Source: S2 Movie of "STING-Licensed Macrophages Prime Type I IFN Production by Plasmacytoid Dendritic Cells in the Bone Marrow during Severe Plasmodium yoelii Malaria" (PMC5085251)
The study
The authors infect mice with the lethal blood-stage parasite Plasmodium yoelii 17X YM and study early innate immune responses, including those of plasmacytoid dendritic cells (pDCs) and tissue-resident CD169+ macrophages in the bone marrow.

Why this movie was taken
It shows both cell types in live, anaesthetised infected mice; S1 Movie is the uninfected counterpart. The tibia was exposed and thinned, and the marrow was filmed by intravital two-photon microscopy 36 h after infection. Green: GFP in Ptcra-Gfp reporter mice, almost exclusively (>95%) in pDCs in bone marrow. Red: CD169+ cells, labelled by intravenous PE-conjugated anti-CD169 antibody 16 h before imaging. Blue: bone (frame label). The file is a montage of time-lapse clips shown in sequence, with a title card and text on some frames. The printed clock appears to read h:min:s and may restart between clips; the tracking legend gives 30 s per frame. No scale is given.

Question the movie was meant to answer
How do pDCs and CD169+ cells look and behave, including relative to each other, in the marrow of infected mice?

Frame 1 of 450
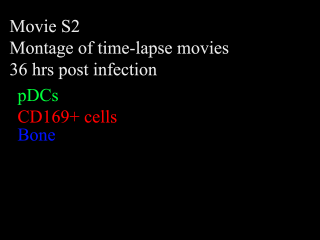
The system is the tibial bone marrow of a living mouse, 36 h after infection with a lethal strain of *Plasmodium yoelii*. Two innate cell types are in play. Plasmacytoid dendritic cells (pDCs), reported by Ptcra-driven GFP, develop in the marrow; in other work they sense microbial nucleic acids through TLR7 and TLR9 and can release large amounts of type I interferon. CD169+ macrophages are resident cells with long processes, known to support erythroblasts, help retain stem cells and clear particles from blood. Their label is an antibody given intravenously 16 h earlier, so it marks cells that the circulating antibody could reach and may also sit inside them after uptake.

Parasites and infected red cells reach the marrow through its sinusoids, so macrophages there are well placed to meet them and pass signals to pDCs, by contact or by secreted factors. The experiment asks whether infection changes how pDCs move, cluster and touch these macrophages; S1 Movie supplies the uninfected baseline.

The opening frame is only a title card, naming the stage of infection and the three labelled components. It shows no cells, so the state of the marrow cannot yet be judged. Because a montage follows, different clips may show different regions or animals.

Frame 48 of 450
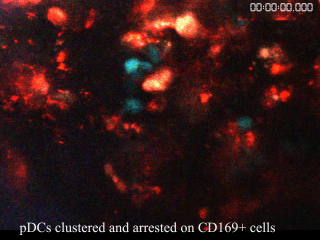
At the start of this clip, several pDCs share a pocket of marrow with large CD169+ macrophages. Three or four GFP+ pDCs lie within a cell diameter or so of two or three strongly labelled macrophage bodies, and the brightest has a short arm, or an adjoining dimmer pDC, directed toward one of them. Another pDC sits against CD169+ material farther away. Such closeness would let a macrophage that has met parasite material signal to pDCs by adhesion or short-range factors, but dark gaps remain beside some pairs, so contact is not proven in this plane.

The CD169 label marks both whole bodies and scattered beads, probably thin processes crossing the plane or antibody taken into endosomes. The brightest bodies also give signal in other channels, perhaps autofluorescence or bleed-through, so that overlap is not evidence of engulfed pDCs.

"Clustered and arrested" is the authors' caption; with the clock at zero, arrest cannot yet be judged.

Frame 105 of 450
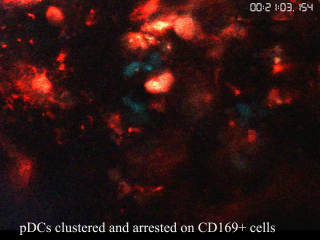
The clustered pDCs stay beside their macrophage for 21 minutes without clearly settling on its main body. A thin dark gap separates their GFP from that CD169+ body at almost every time point, although the lower pDC abuts a smaller CD169+ fragment. The cells keep reshaping: the upper pDC goes from compact to elongated, the lower one flattens, and from 14 to about 19 minutes their GFP signals nearly join in an arc along one side of the macrophage, before separating again. The macrophage itself barely shifts. In uninfected marrow, pDCs have a mean net displacement of about 1.5 µm/min [PMC9648966], or roughly 30 µm over this interval, so "arrested" fits as loss of net displacement rather than stillness. A local chemokine, adhesion to thin or weakly labelled macrophage processes, or tight packing could each hold them while their actin cortex keeps working.

The solitary pDC stays beside CD169+ fragments, stretches away from them at about 20 minutes and lies most of a cell diameter off at 21. Another faint GFP+ patch appears on the far side of the same fragments from about 19 minutes.

The whole field changes abruptly at 14 and 21 minutes, when the cluster's GFP drops sharply after having recovered in between. Sudden depth shifts are therefore likelier than bleaching or reporter loss, and may contribute to the arc and to the solitary cell's last step.

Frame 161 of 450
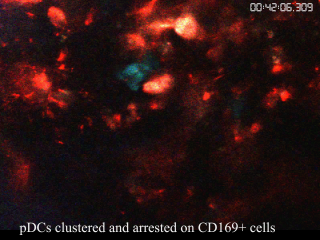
The pDC cluster tightens and closes on its macrophage rather than dispersing. The upper pDCs first stretch into a chain along one side of the CD169+ body, still separated from it by a dark gap. A lower pDC, barely detectable at about 24 minutes and visible again by 28, lies beside a smaller CD169+ fragment at 30. From about 34 minutes it moves steadily toward the others, and at 38 to 39 minutes its edge reaches the end of the nearly stationary macrophage, the first time the gap closes. By 42 minutes the GFP forms one compact mass close against that end. So the pDCs do move, but locally, toward each other and the macrophage, probably crawling toward a short-range chemokine or along unlabelled stroma. Because the lower pDC faded, the cell that joins could be a different one entering the plane.

A small CD169+ body beneath the lower pDC shifts the same way between 34 and 42 minutes. It may be a macrophage process, or a motile cell carrying labelled membrane that follows the same cue.

The solitary pDC dims and returns but stays near the same CD169+ fragments. Another GFP+ cell appears briefly far from the cluster around 30 to 35 minutes, so not every pDC is retained in view.

Several abrupt depth shifts between 29 and 32 minutes make a GFP arc at 31 minutes weak evidence that the cells joined then. The cluster's partial GFP recovery again favours depth over bleaching.

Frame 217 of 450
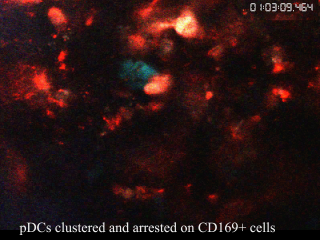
The pDC cluster opens, draws back from the macrophage in this plane, and then spreads onto it. The mass becomes an arch from about 47 minutes, and at 50 to 51 minutes a dark gap again separates its GFP from the CD169+ body. From 52 minutes a separate GFP patch sits on the macrophage's near end while one limb of the arch reaches toward its flank. The GFP then rings a dark, unlabelled space at 56 minutes, and the length of macrophage edge it covers roughly doubles by 58. By 63 minutes that space has filled and GFP lies broadly against the flank, with no resolvable gap. The compact mass at 42 minutes was therefore a passing shape, not an endpoint.

A contact that grows and then persists favours active engagement over chance encounter. In other work, pDCs use ICAM-1 and LFA-1 to form the contacts with infected cells that drive their interferon release [PMC11852802]. In a later study of this malaria model, however, blocking LFA-1 and VLA-4 did not reduce interferon induction in pDCs [PMC9648966], so which molecules act here is open. Neither adhesion nor interferon is reported, and a depth shift near 48 minutes may explain part of the brief separation.

The solitary pDC rounds into a compact, brighter body at about 55 to 60 minutes, then is undetectable by 62 to 63; it may have left or moved out of plane. Faint GFP elsewhere comes and goes, perhaps from passing pDCs.

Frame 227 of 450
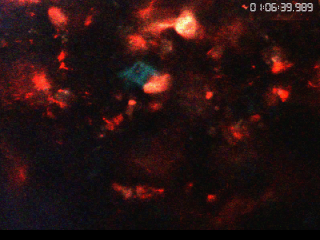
The pDCs stay held against the macrophage's flank through 66 minutes, while their outline changes from a broad mass to a more angular one. The side facing the CD169+ body hardly shifts and the free edges do most of the reshaping, as expected if adhesion anchors one face while actin keeps working elsewhere. Individual pDCs can no longer be separated, so one spread cell or several packed ones would look alike. A small dark spot that persists in the GFP from about 64.5 minutes could be a gap between cells, an unlabelled neighbour or an organelle.

Just below the cluster, a small, strongly CD169-labelled body becomes distinct at about 65 minutes and shifts slightly toward the cluster, with a dimmer portion trailing behind. It may be a macrophage process extending, or a motile cell carrying antibody-labelled membrane, though entry from another depth is possible. It does not touch the pDCs. The solitary pDC does not clearly reappear.

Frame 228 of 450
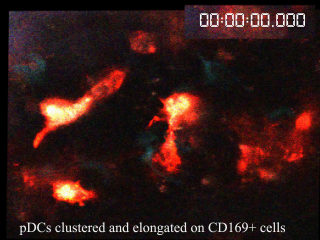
The movie moves to another piece of marrow with its clock back at zero, so the differences from the last frame are not a response of the earlier cluster. Here CD169+ macrophages show their stretched, branching form. One extends thick arms in opposite directions, perhaps along a sinusoid wall, though no vessel is labelled. The central one narrows to a stalk that widens into a second lobe, which could be one cell or two joined end to end, and sends out a thin, hooked process.

Two dim GFP+ patches, probably pDCs or parts of one, lie in the bay between that hook and the lower lobe; the lower patch nearly abuts the lobe. Such branching would give pDCs more surface to adhere to or crawl along. Other pDCs, including a tapered one above the central macrophage, lie apart from strongly labelled bodies, so association is uneven. "Clustered and elongated" is the authors' reading; one time point cannot show whether these pDCs stretch, migrate or stay attached.

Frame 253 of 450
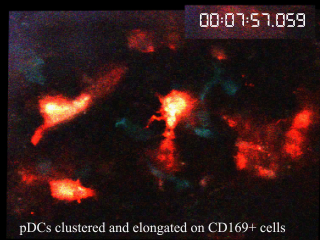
The pDCs here are motile and strongly elongated, crawling around a central CD169+ macrophage that stays in place. For the first 5 minutes or so, GFP+ material stays against the macrophage's lower lobe, brightening and flattening along it. It then thins and breaks up: by 7 to 8 minutes one elongated pDC lies out beyond the hooked process with a brighter tip pointing away, while other GFP forms a thin band curving below the lobe. These are probably cells parting after a brief contact, though identities across the gap are uncertain.

On the opposite side of the stalk, another pDC takes shape under the rounded macrophage body. Only small, dim GFP patches are there at first; from about 4 minutes one becomes an elongated cell, clear by 6 to 8, while the CD169+ bulge beside it shrinks. It may be crawling into the hollow as the macrophage reshapes, or both may come from a change in depth.

Above, the tapered pDC draws out into a long, forked shape, and its body shifts toward the macrophage until one thin arm ends close to the macrophage's flank. Such branching suggests actin-driven probing of several paths.

These pDCs therefore look like transient scanners so far, less confined than the first cluster. The neighbouring macrophage's long arm fades in place, probably from slight focal drift, so some pDC appearances may also reflect depth.

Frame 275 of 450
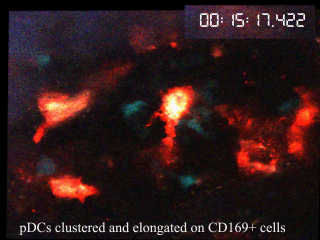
The pDCs around the central macrophage now reshape more than they travel. The pDC under the macrophage body sends a limb to the macrophage's neck between 8 and 10 minutes. That end stays close to the neck until about 13 minutes while the rest points outward, as if adhesion holds one pole and actin stretches the other; by 15 minutes it is shorter and dimmer.

Beyond the hooked process, another pDC withdraws its outward tip, bends into a C around 12 to 13 minutes, then gathers into a brighter mass still short of the hook. It is probably repolarizing nearby rather than adhering there. The thin band below the lower lobe rounds up by 9 minutes and stays beside a small CD169+ fragment, so elongation is reversible.

The forked pDC's arm reaches down the macrophage's flank by 10 minutes, then the cell nearly fades out. The macrophage's lower lobe dims too, so drift in depth may explain part of both losses.

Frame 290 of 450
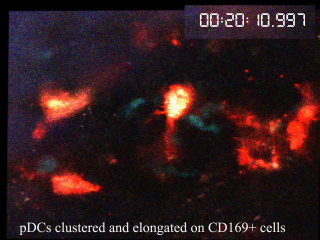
The pDCs stretch out again while staying close to the central CD169+ macrophage, so elongation here comes and goes within minutes. On its right flank, the pDC that had shortened by 15 minutes lengthens into a kinked strand. One end stays near the macrophage's neck, and a second, fainter limb spreads toward the neighbouring CD169+ network by 18 to 19 minutes. It may be probing both macrophages at once, although two overlapping pDCs could look the same.

Below the lower lobe, the rounded pDC flattens from about 16.5 minutes and becomes a thin, dim band by 20, probably spreading along an unlabelled surface such as stroma or a vessel.

The pDC beyond the hooked process narrows and points toward the macrophage body. Faint GFP appears in the gap from about 17.5 minutes, perhaps a thin extension or another pDC, so my "repolarizing nearby rather than adhering" needs caution.

The macrophages hold position, but some arms dim, so depth drift may exaggerate the thinning of the pDCs.

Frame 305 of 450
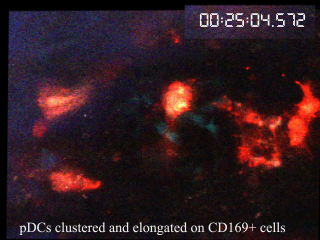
A pDC now appears to lie along the central CD169+ macrophage's stalk, while its partner at the neck holds on. GFP on the stalk is faint at 20 minutes, distinct by 21.5, and stays there; by 25 minutes it is an elongated patch crossing the stalk obliquely. This probably reflects a pDC settling onto the macrophage and spreading, though it may lie just above or below. The band beneath the lower lobe fades over the same minutes and could be its source, but no continuous path links them.

The pDC beyond the hooked process rounds up by 22 minutes, then sends a limb toward the macrophage body without clearly reaching it, which looks like repeated probing.

Between 24.5 and 25 minutes the hook vanishes, the macrophage's core dims and fine strands sharpen in the neighbouring network. The focal plane has therefore probably shifted, so the stalk pDC's sudden lengthening and the probing pDC's near disappearance may be partly optical.

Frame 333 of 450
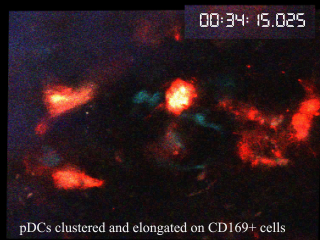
The pDCs keep working around the central CD169+ macrophage, and one of them now reaches its body. Opposite the neck, a pDC, probably the one probing earlier, sends a faint extension toward the macrophage from about 27 minutes. The gap narrows by 28 to 29 minutes, and from about 31 minutes GFP meets the macrophage's edge while the cell brightens and becomes two-lobed. After approaches that stopped short, this looks like probing turning into attachment. A narrow gap at 34 minutes appears for one time point, as the field changes depth, so it is weak evidence of release. The cell's earlier near disappearance was probably largely optical.

The pDC on the stalk dims and, by 29 to 31 minutes, its signal lies farther down toward the lower lobe, where GFP and CD169 overlap again at 34 minutes. It is probably crawling along the macrophage while adherent, though overlap in depth remains possible. The neck pDC keeps its inner end near the macrophage while its forked outer end becomes a single curved tail, consistent with a lasting anchor and a free, exploring pole.

Faint GFP returns above the macrophage from about 26 minutes, where the forked pDC had faded. Below, a small pDC appears by 29 minutes and looks like a thin strand by 34. Several macrophage outlines also change between 32 and 34 minutes, so a new depth shift may contribute to that sudden elongation.

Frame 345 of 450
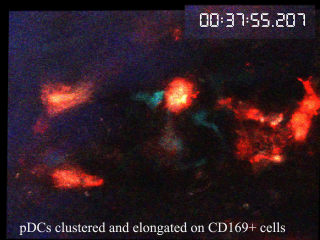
The pDC opposite the neck stays on the central CD169+ macrophage and spreads there. Its inner lobe lies flush with the macrophage's edge at every time point from 35 minutes, after the single gap at 34, and GFP at that edge becomes much brighter than at first contact. By 38 minutes the two lobes have become a broad, bright front with a thin tail trailing outward. That polarized shape fits a pDC that has crawled in and is widening its leading edge on the macrophage, probably through adhesion. Contact that began near 31 minutes is thus consolidating, although a small gap in depth cannot be excluded.

The neck pDC keeps its curved outer tail, but the faint inner strand that reached the macrophage is lost and its inner end looks blunt, so my "lasting anchor" is less certain. On the lower lobe, GFP persists while CD169 signal fades, which a pDC lying over it or a slight depth change would explain. The thin strand below shortens and dims.

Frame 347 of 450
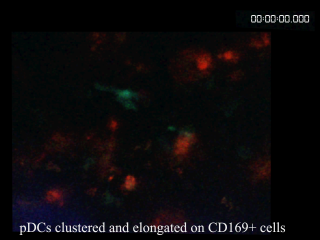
The movie moves to a third piece of marrow with its clock back at zero, so the pDC attachment seen at 38 minutes is not followed further, and the dimmer signals here may reflect depth or settings rather than cell state.

The brightest pDC is already branched, with a long thin process on one side of its body and a short, broader fork on the other. That shape suggests an actin-driven cell with a trailing tail and exploring limbs, but direction cannot be read from one time point. Only faint CD169 signal lies beside it, so this elongation does not clearly depend on a strongly labelled macrophage body; thin processes could be missed.

A second pDC probably caps one end of a CD169+ macrophage, where faint GFP meets or overlaps the body and a small GFP+ spot sits just outside, perhaps the tip of the same cell. Fainter GFP patches are scattered elsewhere. "Clustered" is the authors' caption; these pDCs look mostly dispersed so far.

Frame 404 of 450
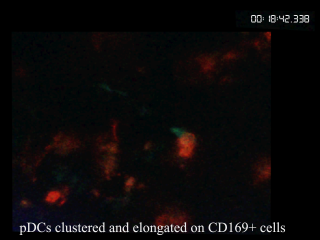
GFP+ pDCs occupy the end of the CD169+ macrophage throughout, but their site on it changes. GFP first caps the top with a small extension outside. From about 5 minutes more GFP builds on the opposite shoulder, while the first signal persists until about 10 minutes with no GFP resolved between them. Two pDCs, or one bent behind the macrophage, would explain this better than one cell crossing its visible face. From about 14 minutes a continuous path appears: the shoulder signal draws back, lies over the top by 16 and projects as a bright wedge from the original side by 17 to 19. That leg probably is one pDC crawling round the end, with adhesion repeatedly made and released as it scans the surface. Another GFP+ patch beside the flank is clearest in the first 6 minutes, then dims or moves off by about 12, suggesting a briefer visit.

The branched pDC gathers its cell body at the far end of its long process by 12.5 minutes, leaving a thin tail behind. That process was therefore leading, not trailing as I suggested. The cell then thins and almost fades, probably leaving the plane, still away from any strongly labelled macrophage: pDCs here elongate during migration too.

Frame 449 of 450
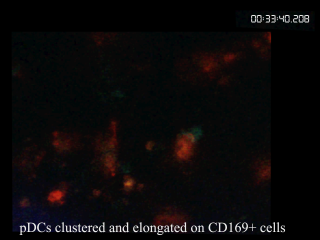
The pDC crosses back over the top of its CD169+ macrophage and ends on the opposite shoulder, which supports scanning with contact broken or thinned only briefly. From 19 to 25 minutes its wedge shortens into a compact body at one corner, with a narrow dark gap at times. It then flattens over the top by 29 minutes and projects outward from the far shoulder by 34. This continuous path favours one crawling cell over two alternating in depth, probably by adhesion turnover and actin-driven protrusion. Reversing over the same surface looks more like local search than passage.

Near the thin CD169+ process, dim GFP appears at its tip from about 20 to 21 minutes and clearly meets it by 22, as a limb of the free pDC or of another at its site. By 24 minutes the cell is a bright arc with this dim part beside the tip. By 26 to 27 minutes it has drawn in and lies farther away, then it fades, so contact lasted only a few minutes.

Across the clips, pDCs range from held clusters to mobile scanners. This region shows little clustering, and whether infection causes any of these behaviours needs the uninfected comparison. No signalling is reported here.

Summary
Bone-marrow CD169+ macrophages can take up infected red cells, and pDCs can make type I interferon when they sense microbial nucleic acid; neither activity is reported in this movie. It shows pDCs moving around largely stationary macrophages in three marrow regions, 36 h after infection.

In the first (0–66 min), several pDCs stay beside one macrophage but remain separated from its main body by a thin gap for about 38 min. They then close in, form a compact mass by 42 min, draw back as an arch at 50–51, and from 52 min spread onto its flank, where they stay.

In the second (0–38 min), pDCs repeatedly elongate and round up around a branched macrophage. One approaches, stops short, meets its edge at about 31 min and spreads there by 38.

In the third (0–34 min), GFP occupies a macrophage's end throughout, at first at two sites together. From 14 min one pDC probably crawls over the top and back, while a branched pDC moves largely apart from strongly labelled bodies. Abrupt depth shifts in the first region and a slow drift, with rising bone signal, in the second probably explain some fading and apparent shape changes.

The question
The movie answers this partly. It shows that pDCs in infected marrow can linger beside CD169+ macrophages, with behaviour ranging from local arrest that becomes sustained apposition (frames 48–227), through elongation, probing and apparent attachment (frames 228–345), to crawling over one macrophage (frames 347–449). The macrophages mostly hold position, and changes in their arms are hard to separate from depth drift. "Clustered" fits the first region well, the second loosely and the third poorly. Contact is likely where no gap is resolved, but is not proven in depth.

The uninfected S1 Movie shows mostly small, scattered pDCs, yet one stays beside a macrophage and repeatedly elongates, so neither feature alone is specific to infection. Three selected regions cannot show a change in frequency. A later study of this model supplies those numbers: infection slowed pDCs and lengthened their mean contact with these macrophages from about 2 to 16 min, and depleting the macrophages restored much of their movement [PMC9648966]. This movie cannot show that signals pass between the cells.

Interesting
First, the clustered pDCs surround a dark space at 56 min, which fills by 63. They may have enclosed an unlabelled cell, such as an infected red cell or another leukocyte, or merely folded around a gap. Confidence is low. Fluorescent parasites, a vessel dye and full z-stacks would test this.

Second, in the first two regions pDCs are held nearby before they touch the macrophage body: about 38 min in the first, with contact then growing from 52 min, and repeated short approaches in the second. A local attractant or unlabelled macrophage processes may confine them before adhesion does. Confidence is moderate, because one plane can miss contacts above or below. In the later study, blocking Gαi-linked chemotaxis rounded the pDCs and lowered interferon but left them immobile, and blocking LFA-1 and VLA-4 did not lower interferon [PMC9648966]. Filming gap closure in full volumes under each treatment would separate attraction from adhesion.

Third, pDC elongation is reversible within minutes and also occurs away from strongly labelled macrophages and in uninfected marrow. It may therefore reflect migration or probing rather than contact-induced activation. Confidence is moderate, because depth drift can mimic stretching. Volumetric shape tracking with an interferon reporter, in infected and uninfected mice, would separate these. Sparse or photoconverted pDC labelling would also show whether the pDC that rounds the macrophage's end is one cell throughout.

